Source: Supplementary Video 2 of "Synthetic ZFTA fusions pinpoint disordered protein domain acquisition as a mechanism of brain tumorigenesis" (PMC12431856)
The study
Ependymomas of the cortex often carry a gene fusion that joins part of the ZFTA protein to a partner such as RELA or MAML2. The authors express fluorescently tagged fusion proteins in cultured human cells and study where they are located, how they move, and what they do to gene expression and tumour formation.

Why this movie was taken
It examines one of the less common variants, ZFTA–MAML2, tagged with the green fluorescent protein EGFP (G-ZFTA-MAML2), in live cells. The cell line is not stated for this movie (the paper uses human neural stem cells and U2OS cells for related imaging). It is a 3D lattice light-sheet recording, deconvolved and rendered in ParaView. The methods give one volume every 30 s for 30 min, but no clock or scale bar is visible in the frames seen. The first frame is a wide view and the last is much closer; a small axis marker sits at lower left. The paper does not explain the blue and green rendering colours.

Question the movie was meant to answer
How is the tagged protein distributed in 3D, and how does its signal behave over time?

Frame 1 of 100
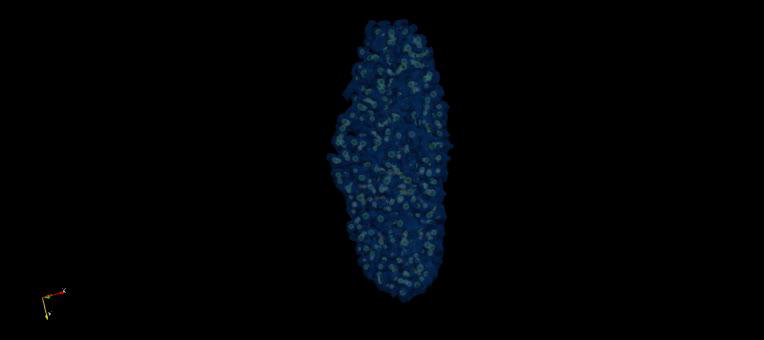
The fusion protein G-ZFTA-MAML2 appears to fill a single nucleus in two forms: a dilute pool spread through the nucleoplasm and hundreds of small concentrated foci embedded in it. The compact, elongated body is probably the nucleus rather than the whole cell, since ZFTA fusions are known to be nuclear, but no membrane or DNA marker confirms this.

In the fusion, ZFTA supplies zinc fingers that bind DNA, and MAML2, normally a Notch co-activator, supplies a largely disordered activation region that can recruit co-activators such as p300. In other transcription factor fusions, weak contacts among many such disordered regions, anchored by DNA binding, gather the protein into condensates at target genes. The recording asks whether these foci behave that way: whether they persist, move, merge or exchange with the dilute pool.

At the start the foci are already assembled, so the fusion is at a level that sustains clustering. They are rounded, similar in size and scattered from edge to interior, with some touching in pairs or short chains, which could be neighbours on chromatin or foci about to merge. Many look like rings, but this probably reflects nested intensity shells in the rendering rather than hollow condensates. One frame cannot show whether they are liquid.

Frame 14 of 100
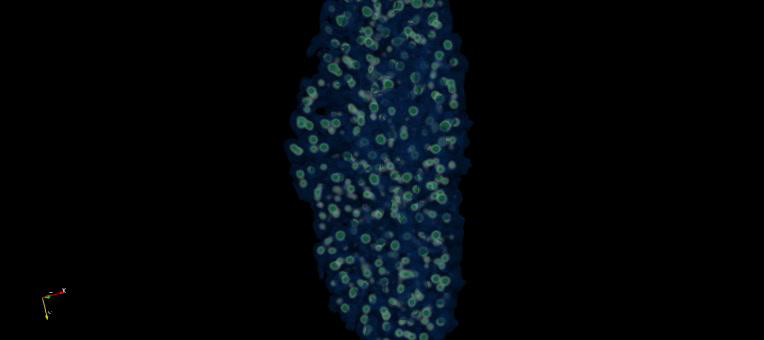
The foci of G-ZFTA-MAML2 shift slightly but keep their neighbours, with no clear merging, splitting or dissolution. The view moves in throughout, yet the recorded volume advances only twice, at frames 3 and 9, and only at those steps do foci move relative to one another. The elongated focus at the bulging nuclear edge tilts further and the small group beside it rearranges, while both stay recognisable throughout. Near the middle, two rounded foci lie side by side and change their spacing at each step. Small moves among lasting neighbours would fit foci tethered to chromatin through the ZFTA zinc fingers, though confinement by a crowded nucleoplasm would look the same.

The foci stand out more strongly while the pool between them darkens. This could suggest protein moving from the dilute pool into foci, but the shift runs smoothly with the approach even while one volume is held, so it is a rendering effect. Closer up, many rims enclose signal rather than empty space, supporting dense-cored foci over hollow shells. Touching pairs remain distinct or elongated, and some may only overlap in depth.

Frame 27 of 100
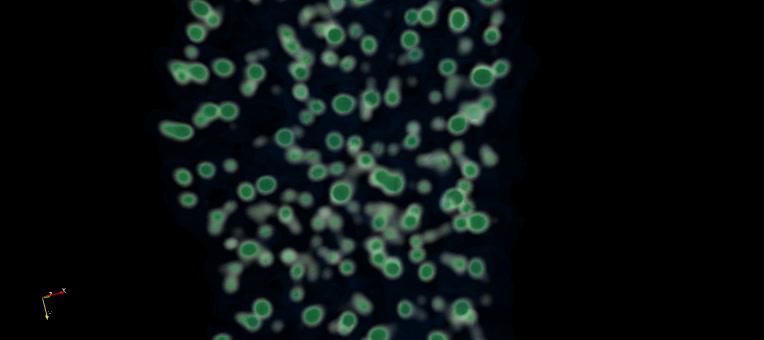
The foci of G-ZFTA-MAML2 jostle and change shape while mostly keeping their neighbours. The recording advances by three volumes here, at frames 15, 21 and 27, and all the local movement falls on those steps. The elongated focus at the bulging nuclear edge swings from tilted to nearly level and back to a slight tilt, and the trio beside it opens from a compact cluster into a chain. Enlargement alone should not bend or turn a single focus, so these moves are real. Confined motion of this kind would fit foci riding on fluctuating chromatin.

Near the middle, the two neighbouring foci come into contact, appear joined core to core by frame 21, and share one peanut-shaped outline at frame 27. This could be early coalescence, but overlap in depth or the rendering threshold could produce the same shape, and it has not rounded up.

Most larger foci now look solid, and their sizes vary more than they first appeared to. The pool's continued fading still tracks the approach, so it does not show depletion.

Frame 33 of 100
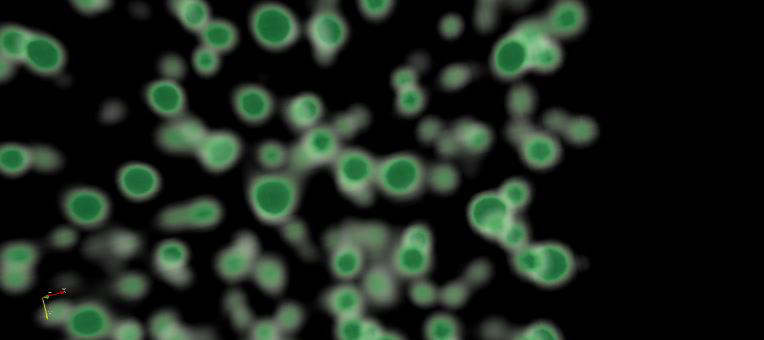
The G-ZFTA-MAML2 foci hold their shapes and arrangement through frame 32 while the view closes in, because one volume is held from frame 27, then rearrange locally in one step at frame 33 when the next volume appears. How fast the foci moved within the step cannot be read from it.

Across it, the central peanut-shaped focus resolves into two round foci whose cores stand clearly apart, linked only by haze. In the previous volume even the dense cores looked continuous, so core-to-core continuity alone does not prove fusion: this was brief contact, or overlap in depth. Conversely, two small foci beside the largest central focus now share one elongated outline, which carries the same ambiguity and has not rounded up.

The larger foci keep their overall layout, so movement appears confined to about a focus width, as expected if the ZFTA zinc fingers anchor them to fluctuating chromatin. The pool is no longer visible, but it faded during the approach while the foci stayed unchanged, again pointing to rendering.

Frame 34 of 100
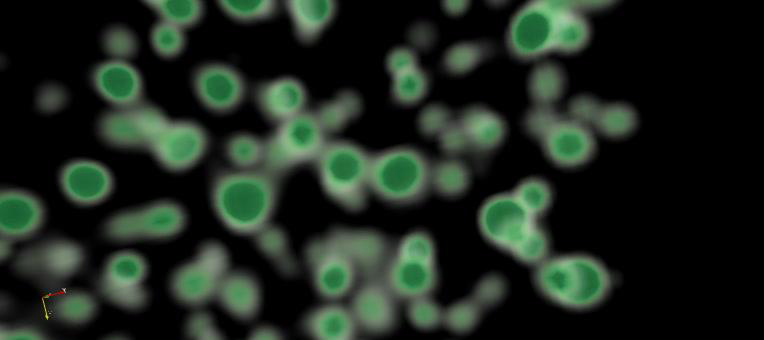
The G-ZFTA-MAML2 foci show no motion of their own here, because frames 33 and 34 show one recorded volume from a closer viewpoint. The spreading apart and growth, by about a fifth, is enlargement, so the condensates are not seen to swell, drift or fuse. The elongated outline beside the largest central focus keeps one denser end, but its lack of rounding says nothing about fusion, since no time passes.

A second trio, at the nuclear edge opposite the bulge, comes into clearer view: one large focus with a small focus above and another below. The pair next to it shares one oval outline around two dense spots. Its waist looks smoother than before, but only the viewpoint has changed, so the two foci probably overlap more along the line of sight. The separate cores argue for two intact condensates at different depths.

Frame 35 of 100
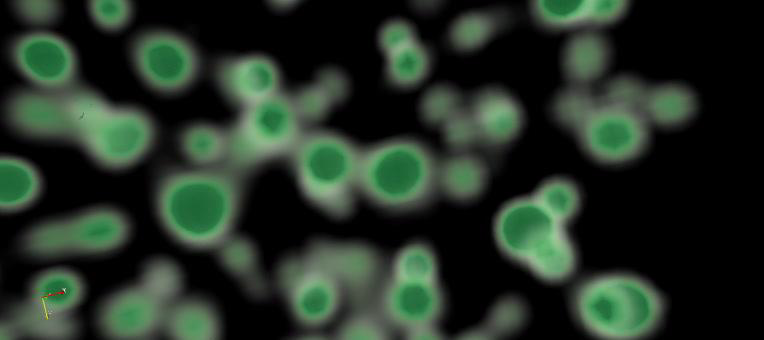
The G-ZFTA-MAML2 foci keep their layout because the same volume is still being viewed, now enlarged by about a quarter. There is no evidence here of condensates growing, drifting or fusing.

The closer viewpoint does help with depth. In the oval pair at the nuclear edge two dense cores remain, with one curved face lying across the other. That looks like two intact foci partly overlapping along the line of sight rather than two liquid drops mixing.

In the neighbouring trio, the lower small focus now lies across more of the large one and blends with its edge. With no time passing, this cannot be jostling or closer contact; the small focus must sit at a different depth, so the viewpoint shifts it against its neighbour. The large core stays separate. Outlines that join and part with viewpoint alone set a caution for later: a shared outline is not evidence of merging unless it persists and rounds up.

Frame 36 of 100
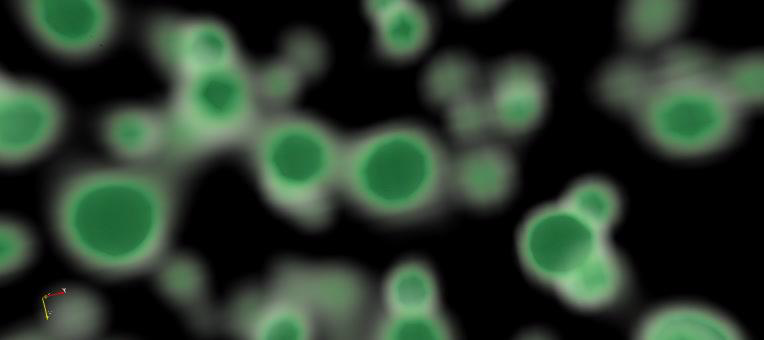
The G-ZFTA-MAML2 foci keep the same neighbours, as they must, since the volume has not advanced and only the viewpoint moves closer. Their unequal enlargement is informative: the largest focus, left of the central pair, grows by about 45 percent while the pair grows by about 40 percent. In a held scene this is perspective, so the condensates lie at different depths, distributed through the nuclear volume rather than in one layer.

In the trio at the nuclear edge, the large focus shows a rounder, nearly complete core margin, with the lower small focus beside it. The earlier blending was therefore overlap along the line of sight, not contact. The oval pair at the nuclear edge is leaving the view, so its fate can no longer be judged.

Faint signal still links some neighbouring foci. It could be dilute protein between condensates, but blurred edges would look the same. This stability is no test of chromatin anchoring.

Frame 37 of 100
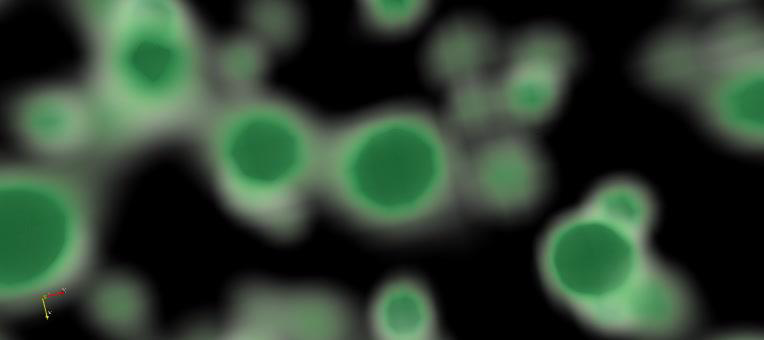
The G-ZFTA-MAML2 foci do not move in this interval: it is still the same volume, seen from closer. The central neighbours remain two round condensates, with separation and cores enlarging together by about a third, so there is no sign of coalescence or growth.

In the trio at the nuclear edge, the lower small focus shifts away from the large one by more than enlargement of the group explains, while the upper small focus stays close. In a held volume that shift comes from depth, and suggests the lower focus lies nearer the viewer than the large one.

Just beyond the left of the central pair, two stacked foci now share a smoother outline and the upper core looks faint. Again the viewpoint, with the upper focus partly out of view, accounts for this rather than fusion. Diffuse signal still bridges the stack to a small neighbour, perhaps dilute protein or simply merged blur. Any real joining or parting must be judged once volumes advance.

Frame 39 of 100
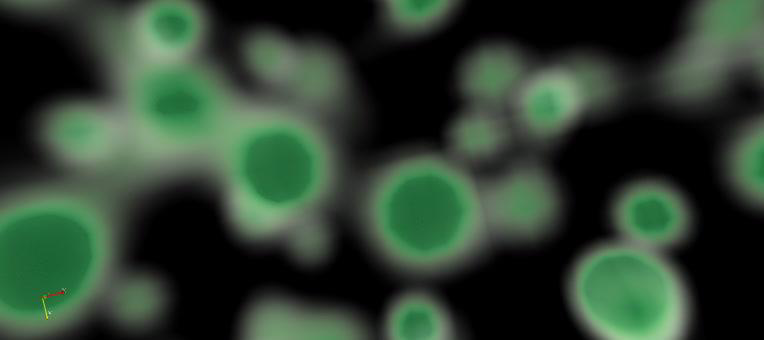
The G-ZFTA-MAML2 foci now move independently as the recording advances by one volume. The approach has stopped at frame 37, and the large foci keep nearly constant size. Most share a similar shift, suggesting nuclear drift or a small view change, but individual foci depart from it. The central neighbours separate as the right one moves further, replacing their faint bridge with a clear gap, which suggests that bridge was blur or brief proximity. The left one instead closes in on the lower of the two stacked foci, so it is exchanging one neighbour for another. Such jostling, within about a focus width, fits condensates on flexible chromatin, though tethering is not tested directly.

The stacked foci pull apart into two distinct cores, confirming that they had not fused.

In the trio at the nuclear edge, the upper small focus draws away to a narrow contact, while the lower one no longer stands apart: the large focus has become a paler oval with one denser spot. This is a coalescence candidate, but the small focus passing in front would look similar, so the oval must persist and round up.

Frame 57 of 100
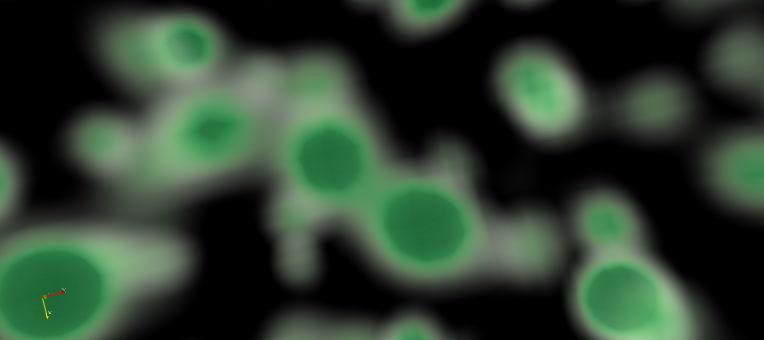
The G-ZFTA-MAML2 condensates touch and part across three further volumes (frames 45, 51 and 57) without the large ones lastingly fusing. At frame 45 the left central focus is joined, dense core to core, with its smaller neighbour on the far side from its partner; by frame 51 those two cores are separate again. That was either a reversible contact or overlap in depth, and it warns that joined cores alone do not prove fusion.

The left central focus then swings to its original partner. Their gap closes and a strong neck links them at frame 51, thinning by frame 57 while both cores stay distinct. Repeated approach without completed merging suggests something holds them back, perhaps tethering to flexible chromatin through the ZFTA zinc fingers, or that the necks are partly blurred proximity.

In the trio at the nuclear edge, the large focus regains a round dense core, turns pale again, then shows that core once more with a paler focus beside it. The coalescence candidate in the last note was therefore probably a small focus passing in front. Among the small foci on the right, a cluster spreads into a chain, then leaves one oval of uneven density, which could be fusion or overlap.

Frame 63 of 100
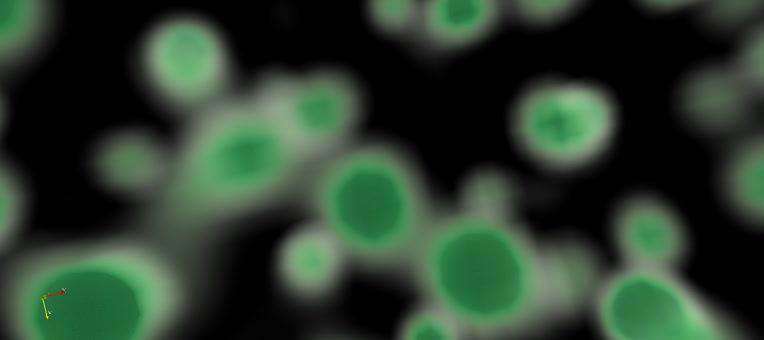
The G-ZFTA-MAML2 condensates keep changing partners, while the large ones stay separate, over a single volume step. Most foci share a drift in one direction, as if the nucleus or view shifted, but the central neighbours depart from it. Their centres move about 13 percent further apart while their cores look only slightly larger, and their bridge fades to a thin haze, so the neck in the last note was reversible contact or blurred proximity. The small focus above the left one now sits against the paler focus on that side, while another lies in contact with the right one. This jostling fits flexible chromatin.

Small foci give only hints of liquid behaviour. A faint, irregular chain below the left central focus is replaced by one round focus, and an elongated pair above the paler focus by one round outline. The uneven oval on the right has also rounded, but still holds a separate dense patch. These could be fusions, though foci overlapping or shifting in depth would look similar.

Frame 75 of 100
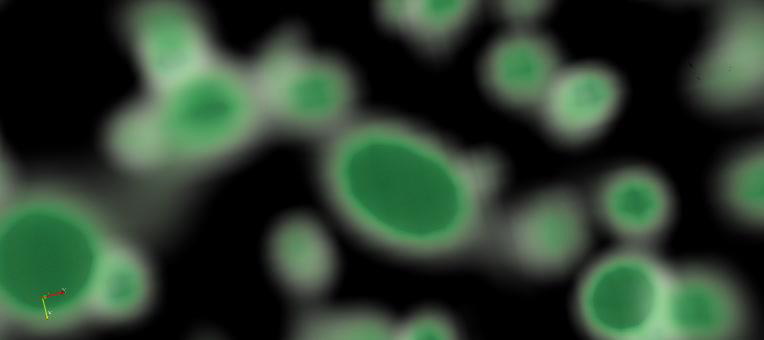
Two large G-ZFTA-MAML2 condensates now fuse, the clearest liquid-like event so far. The central neighbours, separated by a thin haze at frame 63, form one waisted body with a continuous dense core in the very next volume (frame 69), which in the following volume (frame 75) has lost its waist and shortened into a smooth ellipse. Its length-to-width ratio falls from about 2.3 to 1.5. Joined cores had appeared earlier in this pair and come apart, so continuity alone is weak evidence; what is new is that the waist fills in, no seam or second core remains, and the body contracts along its length while widening. Overlap in depth is now a poor explanation.

Such rounding is expected when surface tension pulls mobile protein together. The two steps take about one minute if successive volumes are 30 seconds apart, longer if volumes were skipped. Chromatin tethering, if present, does not prevent fusion.

Contact alone still does not mean merging. The uneven oval on the right opens into two round foci, so it was overlap or brief contact, and the focus below the left central neighbour briefly shows two lobes before becoming one oval.

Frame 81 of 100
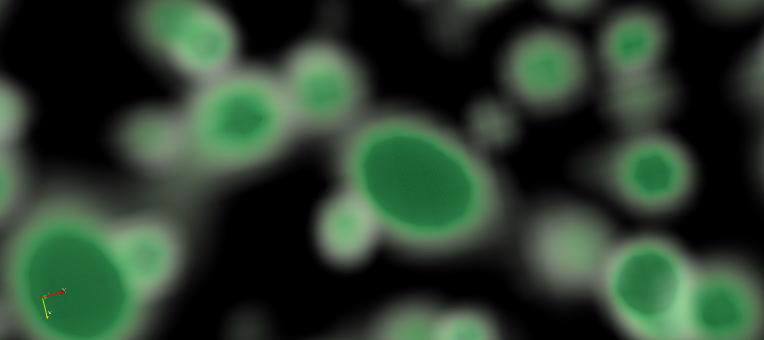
The fused G-ZFTA-MAML2 condensate continues to relax toward a sphere. Its dense core shortens slightly along its long axis and widens slightly across it, taking its length-to-width ratio from about 1.5 to 1.4, and it stays one smooth body with no seam or second core. That persistence strengthens the fusion reading and argues against a chance overlap. This is a single volume step, about 30 seconds if none were skipped, so relaxation is slower than in the step before, when the waist filled in.

A small focus now moves against the fused body's lower flank but keeps its own centre, so this is contact only. On the opposite side, a faint focus separates from the body. The largest condensate, left of the fused body, goes from nearly round to oval while its small companion stays distinct. It may have been deformed, turned, or be overlapping another focus.

In the group around the paler focus beside the fused body, the left-hand small focus draws away and fades as the right-hand one closes in. Several small foci brighten or dim, more likely from movement in depth than from assembly or dissolution.

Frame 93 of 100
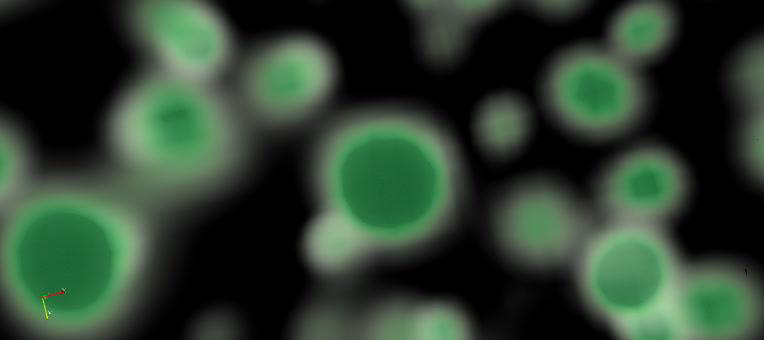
The fused G-ZFTA-MAML2 condensate becomes nearly circular over two further volumes, its length-to-width ratio falling from about 1.4 to 1.25 and then 1.05. Its long axis shortens while its short axis widens, as expected when surface tension rounds a drop of constant volume; simple rotation to end-on would not widen it. The volume estimated from its outline stays within about 15 percent of its average since joining, with no steady loss. This rounding takes about one minute, or two from the waisted stage, if volumes are 30 seconds apart and none were skipped. The contents are liquid-like, and any chromatin attachment gives way or moves with the drop.

The largest condensate, to its left, also turns from oval to nearly round, but without enlarging. Its small companion blends into its flank, through fusion or by slipping behind it.

On the right, a medium focus and its faint neighbour are replaced by one larger, denser focus between their former positions, a good fusion candidate, though alignment in depth could mimic it. The small focus under the fused body still stays outside it, and the right-hand focus of the group beside it separates cleanly, so contacts remain selective or reversible.

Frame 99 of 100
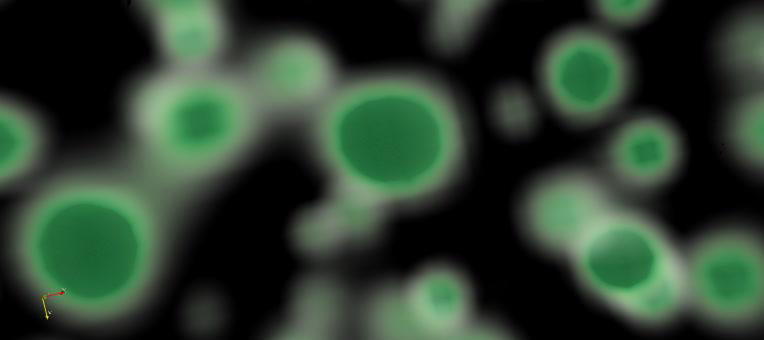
The fused G-ZFTA-MAML2 condensate stays one smooth body but loses a little of its circular outline in the last volume step. Its length-to-width ratio rises from about 1.05 to 1.17, roughly 30 seconds later if no volume was skipped. A soft drop may be deformed by surrounding chromatin or neighbours, or may have turned to show a longer axis. It has moved toward the right-hand small focus of the group beside it, and their hazes now touch. Beneath it, the small focus is replaced by two fainter lobes joined by haze, through splitting, stretching or another focus moving into view.

The largest condensate, to its left, stays round and its companion does not reappear; it has not grown, so a merger is possible but unsupported by size. On the right, the fusion candidate persists as one round focus with a larger dense core, clear of its neighbour, while farther down another focus closes in on its own neighbour with cores still distinct.

Overall, the movie shows persistent, mobile condensates whose contacts are mostly reversible, with one well-supported, liquid-like fusion that rounds up over a few volumes. It does not test chromatin binding or gene activation.

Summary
G-ZFTA-MAML2 gathers into hundreds of condensates in what is probably one nucleus, alongside a more dilute pool. In other work ZFTA-MAML2 is nuclear and punctate (PMC13474238) and a MAML2 activation region recruits p300/CBP in another fusion (PMC8119194); MAML2's disordered region probably supplies the weak contacts that cluster the protein. The condensates are already assembled at frame 1. The view closes in until frame 37.

The movie holds each volume for about six frames: 18 distinct volumes appear, with new ones at frames 3, 9, 15 and so on to 99. Frames 33–38 are a single volume. At every step the condensates jostle, touch and part, mostly keeping their neighbours. Two large central condensates, neighbours since the early volumes, join between frames 63 and 69, one volume step. The body shortens to nearly circular by frame 93, four steps later, and is slightly oval again at frame 99. If successive volumes are 30 s apart, joining takes at most 30 s, rounding about two minutes, and the whole movie about 8.5 minutes. The stated 30-minute recording would hold about 60 volumes, so this is an excerpt, or volumes were skipped and these times are longer. The system behaves as persistent, mobile condensates that can fuse.

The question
The movie answers partly. Distribution is fairly clear: condensates of varied size are scattered from nuclear edge to interior (frame 1), and their unequal enlargement within one held volume (frames 33–37) shows they lie at different depths. Without a DNA or membrane marker, the nuclear location remains an inference.

Over time, the condensates persist, move locally and make mostly reversible contacts (frames 3–63). One well-supported fusion shows liquid-like behaviour: two round cores at frame 63 are one waisted body at frame 69, a smooth ellipse at frame 75 and nearly round at frame 93. Its length-to-width ratio falls from about 2.3 to 1.05 while its estimated volume shows no steady loss. Other mergers remain ambiguous because of depth overlap. Exchange with the dilute pool, chromatin binding and gene activation are not shown; the pool's fading follows the rendering.

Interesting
1. Fusion relaxes over minutes at most a few. The waist fills within about one volume step, but rounding takes about three more, and some roundness is lost by frame 99. Viscous contents or resisting chromatin could set this pace. In a companion movie of another fusion, G-ZR, joined condensates stay irregular to the end, so relaxation may differ between variants. Confidence is moderate for the sequence, low for absolute time and cause. Test with timed volumes, FRAP inside condensates, relaxation time against size, and DNA co-imaging.

2. Joining does not guarantee fusion. The pair that fuses at frame 69 already looked joined core to core in frames 21–32, then separated at frame 33; its left member joined and left another neighbour at frames 45–51. Chromatin tethers could hold neighbours back, as simulations of nucleoli (PMC8613291) and telomere experiments (PMC8988007) suggest, though some contacts may be only depth overlap. Confidence is moderate. Test by 3D distance tracking with wild-type and zinc-finger-mutant fusions.

3. Small condensates persist beside much larger ones (frames 34, 99) without obvious wholesale coarsening. Chromatin may limit merging, or large foci may sit on dense clusters of binding sites, but the movie may cover only minutes. Confidence is low, because the close view samples few foci and they move in depth. Test by measuring whole-nucleus volumes over a longer time and combining DNA FISH with ZFTA binding maps.

